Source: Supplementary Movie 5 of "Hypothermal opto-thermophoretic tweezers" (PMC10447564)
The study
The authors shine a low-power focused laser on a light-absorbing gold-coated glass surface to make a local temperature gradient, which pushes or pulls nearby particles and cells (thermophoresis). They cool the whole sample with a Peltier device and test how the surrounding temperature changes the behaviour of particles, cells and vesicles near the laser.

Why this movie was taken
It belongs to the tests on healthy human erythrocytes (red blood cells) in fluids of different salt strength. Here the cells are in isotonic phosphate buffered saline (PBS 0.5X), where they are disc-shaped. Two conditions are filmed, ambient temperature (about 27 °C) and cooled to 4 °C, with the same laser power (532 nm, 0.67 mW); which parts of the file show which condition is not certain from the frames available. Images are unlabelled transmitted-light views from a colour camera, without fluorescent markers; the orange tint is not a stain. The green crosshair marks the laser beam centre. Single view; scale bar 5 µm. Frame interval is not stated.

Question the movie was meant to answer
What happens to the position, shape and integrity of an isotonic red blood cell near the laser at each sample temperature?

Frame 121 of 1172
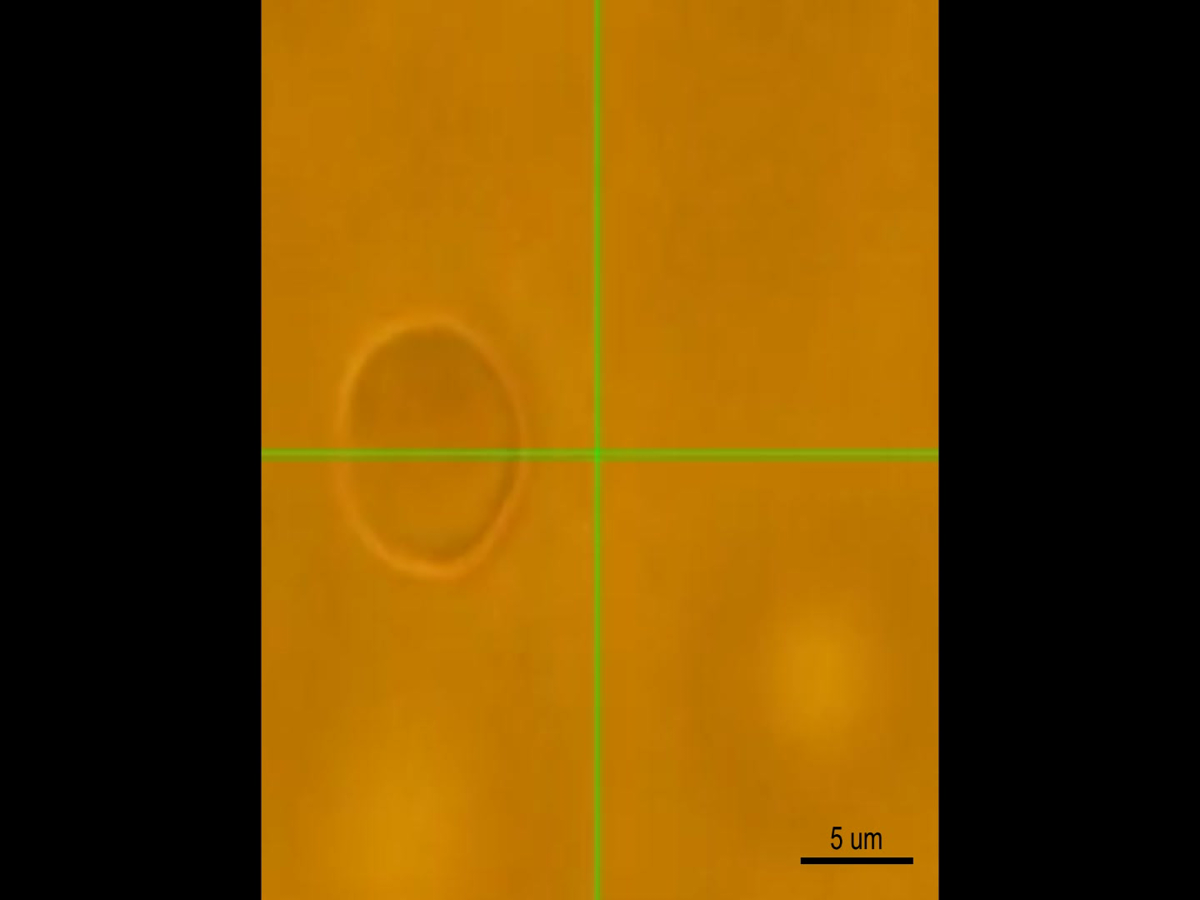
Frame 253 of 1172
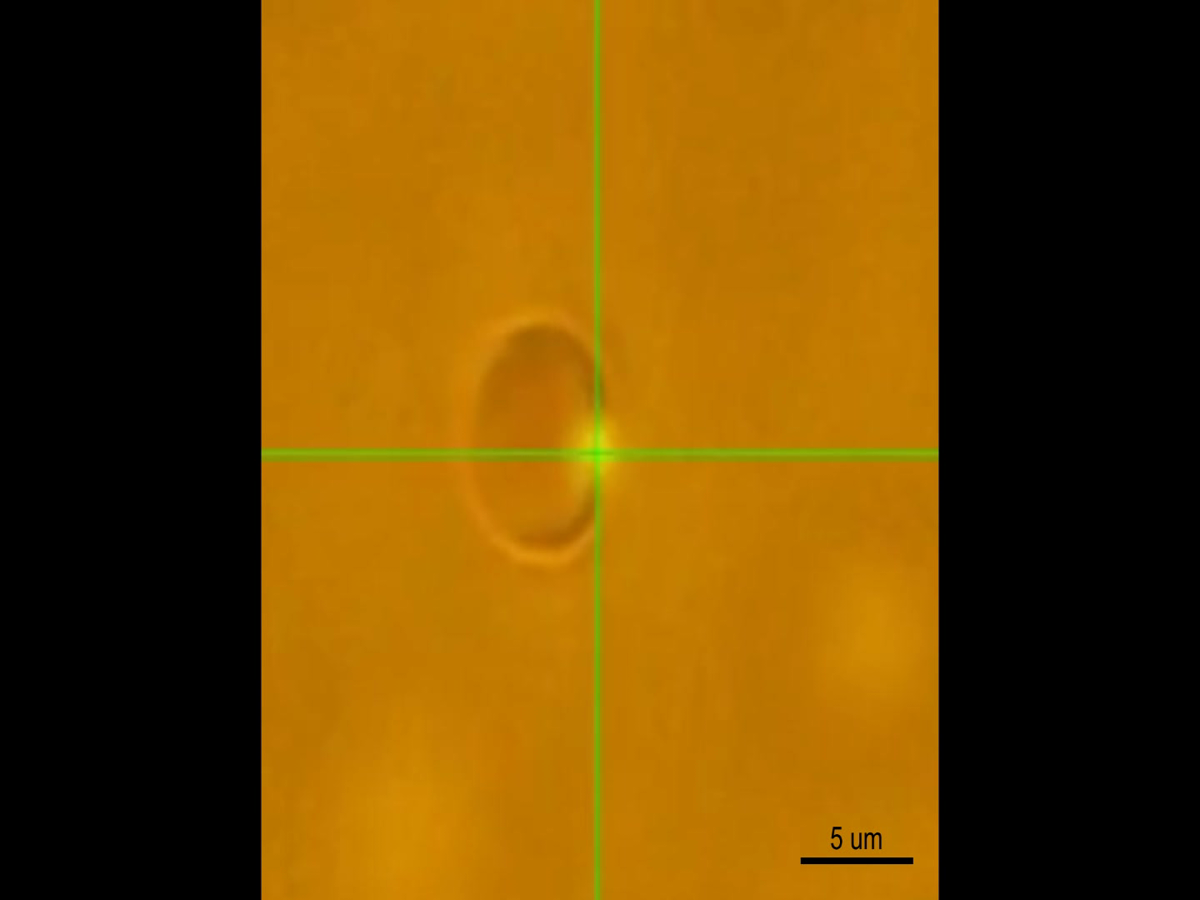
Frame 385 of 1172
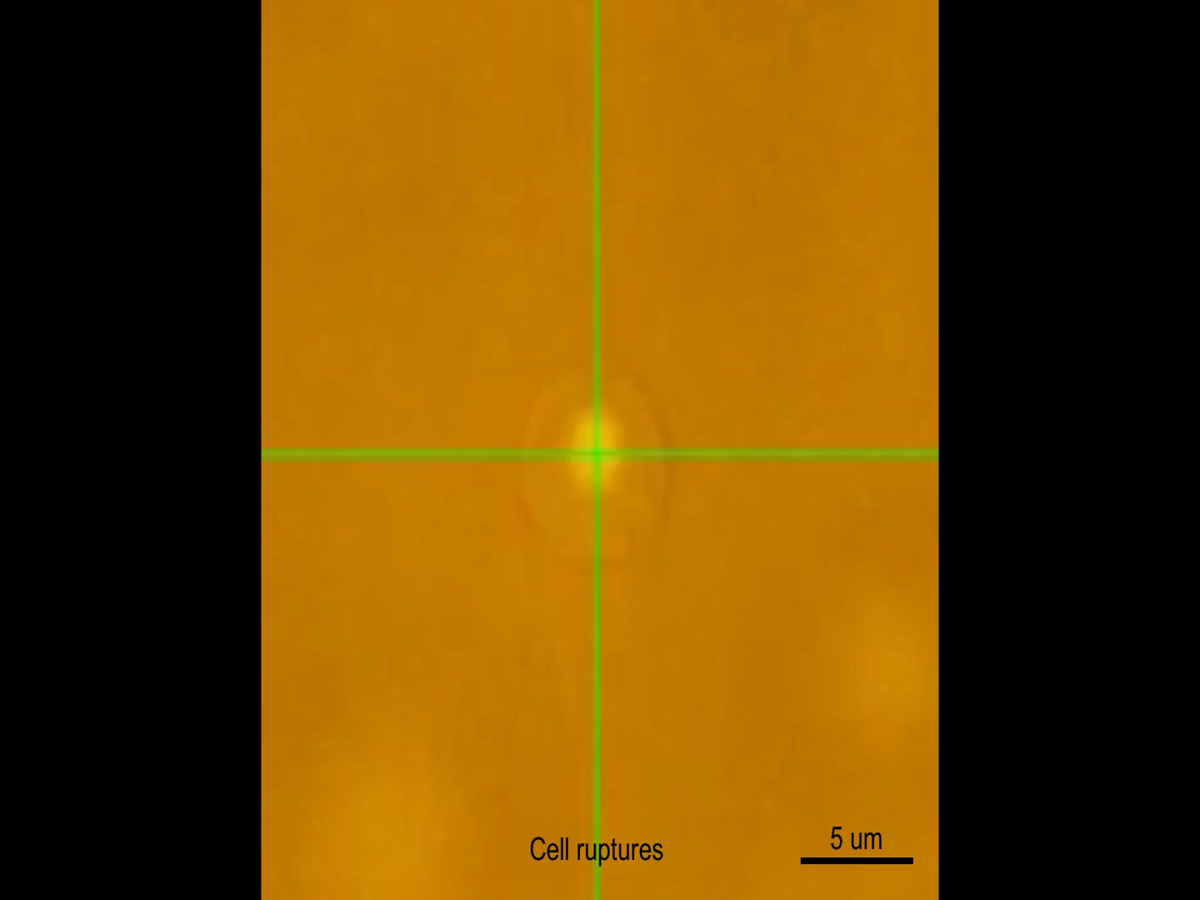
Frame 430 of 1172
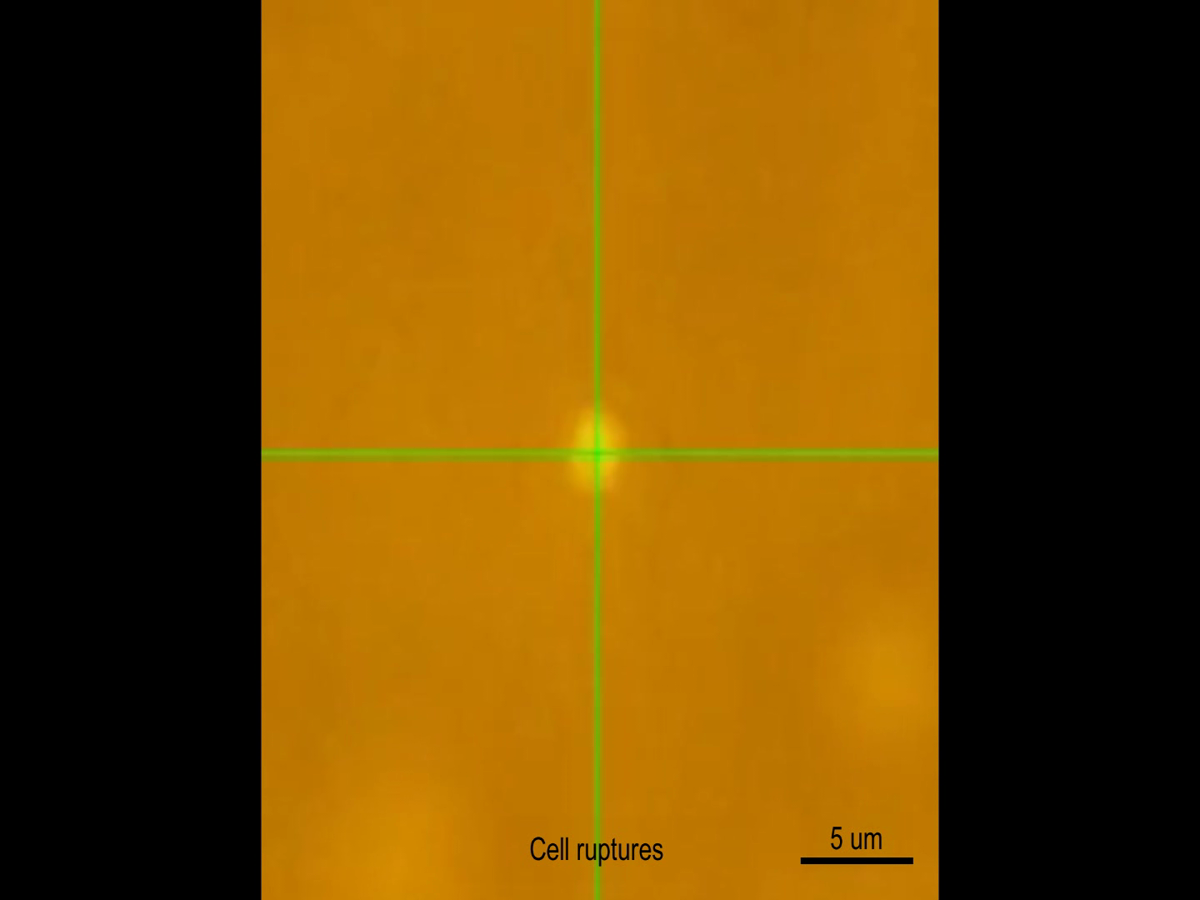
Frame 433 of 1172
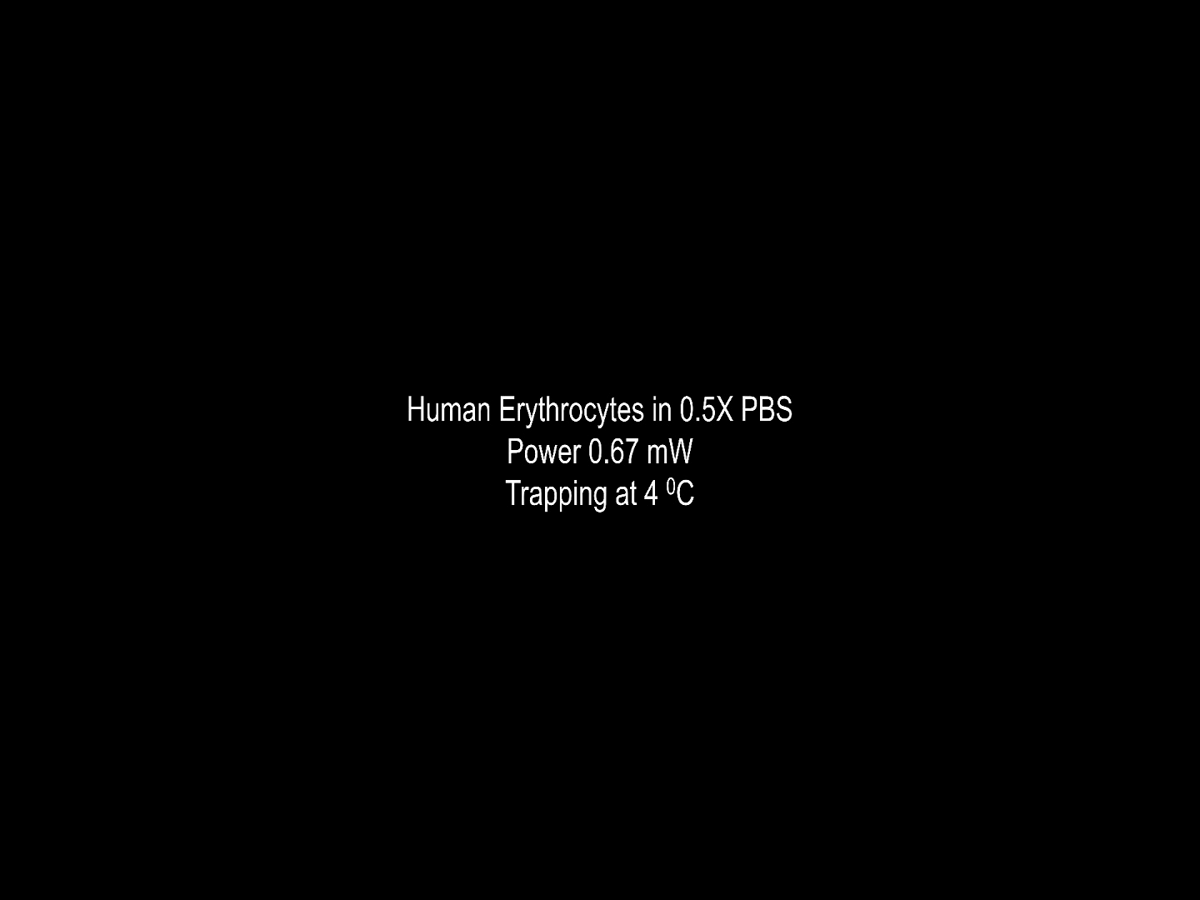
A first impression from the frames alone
The ghost shrinks to about 0.85 of the disc diameter in both directions, close to what a sphere of the same membrane area would give. Seen: at 271 the cell is narrowed along its travel axis but still full length across it. By 301 the pale ghost is reduced by a similar fraction in both directions relative to the original disc, so picture stretching does not explain it. Known: a normal 8 µm red cell has roughly 135 µm² of membrane, and a sphere of that area is about 6.5 to 6.6 µm across, near the ghost size. Inference: heat may have freed the membrane from its disc-setting skeleton and sphered it during lysis with little net membrane loss. That favours pore or single-hole leakage over fragmentation. The movie does not show whether sphering precedes the leak, which would suggest ion leak and swelling, or follows it.

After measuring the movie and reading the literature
Emptied red cell narrows, but sphering is unproven
In the one red cell that burst at the laser, the pale shell left behind was round and about a tenth narrower than the original disc, but the exact figure depends on which edge is measured and does not show that the membrane became a sphere.

The test that matters most, a z-stack or other depth measure, cannot be run on this movie, so the claim that the emptied cell became a sphere stays untested. There is one ruptured cell and one event.

That cell is drawn to the hot spot at 27 °C, loses its contents between about frames 277 and 345, and leaves a pale round shell. After correcting the squeezed picture, I measured its size in several ways. On the same dark-to-bright edge the shell is 0.95-0.97 of the disc. On a rim position that ignores whether the rim is bright or dark it is 0.89, from 7.98 to 7.1 µm, and the reduction is roughly equal in both directions. Comparing the shell's dark line with the disc's bright halo gives 0.84. The shrinkage is therefore likely real and near 0.9, but the figure of 0.85 sits at the low end of a range set by edge definition. The rim changes from bright halo to dark line just as the contents go, and this is the main uncertainty.

At frame 271 the cell is narrowed along its travel direction, as reported. Its height had already dropped slightly, from about 7.75 to 7.5 µm, while still full of contents. On loss, the width recovers from about 6.5 to 7.6 µm, giving the round outline. This fits rounding up, and equally a tilted or bent shell settling flat.

The control is a single cell at 4 °C that never ruptures. Its rim also narrowed, to 0.91-0.93, while passing over the beam, but recovered to 0.97 and ended oval. Narrowing therefore does not require rupture, yet the control does not fully reproduce the ghost's lasting reduction. No other erythrocyte movie opened contains rupture.

A sphere of the same membrane area would be about 6.5 µm, or 6.8 µm at the critical volume used for electrically lysed cells (PMC10097772). The shell is at least 7.0 µm by every usable measure. A partly rounded or flattened shell is slightly favoured, but scale error and variation between cells leave a sphere open. Size alone does not tell a pore from minor vesicle loss, and partial video refresh at frames 277-281 hides whether rounding came before the leak.

Heating to 49-50 °C is known to abolish disc shape (PMC6526551), and shrinkage to a ghost during lysis is known (PMC10097772). The source shows rupture in Fig. 3b without measuring size. What remains is one rough thermal example of a known kind.

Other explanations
1. Sphering at nearly constant membrane area (first reader). For: round ghost, polarity-independent ratio 0.89, width recovers on loss. Against: about 6.5 µm is expected (established-value estimate), or 6.8 µm at the critical lysis volume (2 x 3.39 µm, PMC10097772); the ghost is 7.0-7.1 by rim centroid or dark line and 7.5-7.7 by outer edge. The gap from 6.8 to 7.0 is within scale and cell-size uncertainty, so it is not excluded. About 0.35.
2. Flattened or partly rounded shell, not a full sphere. For: size above the sphere value by every measure. Against: no z data. About 0.45.
3. Focus or height change only. For: rim polarity also changes in the intact 4 °C cell. Against: contrast really disappears over f281-345, and the intact cell largely recovered its diameter. About 0.15 as sole cause of the size change; likely a contributor.
4. Fragmentation or vesicle loss. For: heat is known to cause it (established knowledge). Against: no shed vesicles noticed by eye, not quantified. About 0.05 for large loss; size cannot exclude small loss.

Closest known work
Nearest opened: PMC10097772 (passages). Video of single human red cells after electroporation: swelling to a sphere (critical volume about 160 fL, radius 3.39 µm), haemoglobin loss in about 1-1.5 s, contraction to ghosts of radius 2.61 ± 0.23 µm. Same: disc to smaller haemoglobin-depleted ghost within seconds in transmitted light. Different: electrical trigger, visible sphere stage, jet motion, smaller ghosts (5.2 against about 7 µm). Left as new: only one thermal example at a gold hot spot with a rough size.
PMC6526551 (opened in passages): after 49-50 °C only 1.0 ± 0.5% of red cells remain discocytes and the spectrin network is chaotic. Supports the plausibility of heat-driven loss of disc shape; no lysis sequence or ghost diameter, and a much longer, bulk heating.
PMC10447564 (source, opened in passages) and PMC9882605 (preprint, opened in passages): rupture without measurement.
PMC10969559 (abstract only): haemin-induced spherization and haemolysis with ghosts.
PMC9867239, PMC10368044 (abstracts only): red-cell stability and tilting in optical traps.

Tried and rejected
My first conclusion, that the 0.85 is mainly a boundary artefact, was narrowed after a polarity-independent measure gave 0.89. The claim that the 4 °C cell narrowed lastingly by the same amount was dropped: it was 0.91-0.93 briefly, then 0.97. Rotated-ellipse fits drifted off the cell. One script failed on a missing frame number. Bright contours after f161 and dark contours at f281-321 locked on to wrong edges and are unused. The 4 °C vertical profile is unreliable at f783-831 and after about f975. Movie 6 rings were too faint for a sphere-size reference, and Movie 7 cells are spiculated. The order of sphering and leak cannot be read because of partial refresh at f277-281.

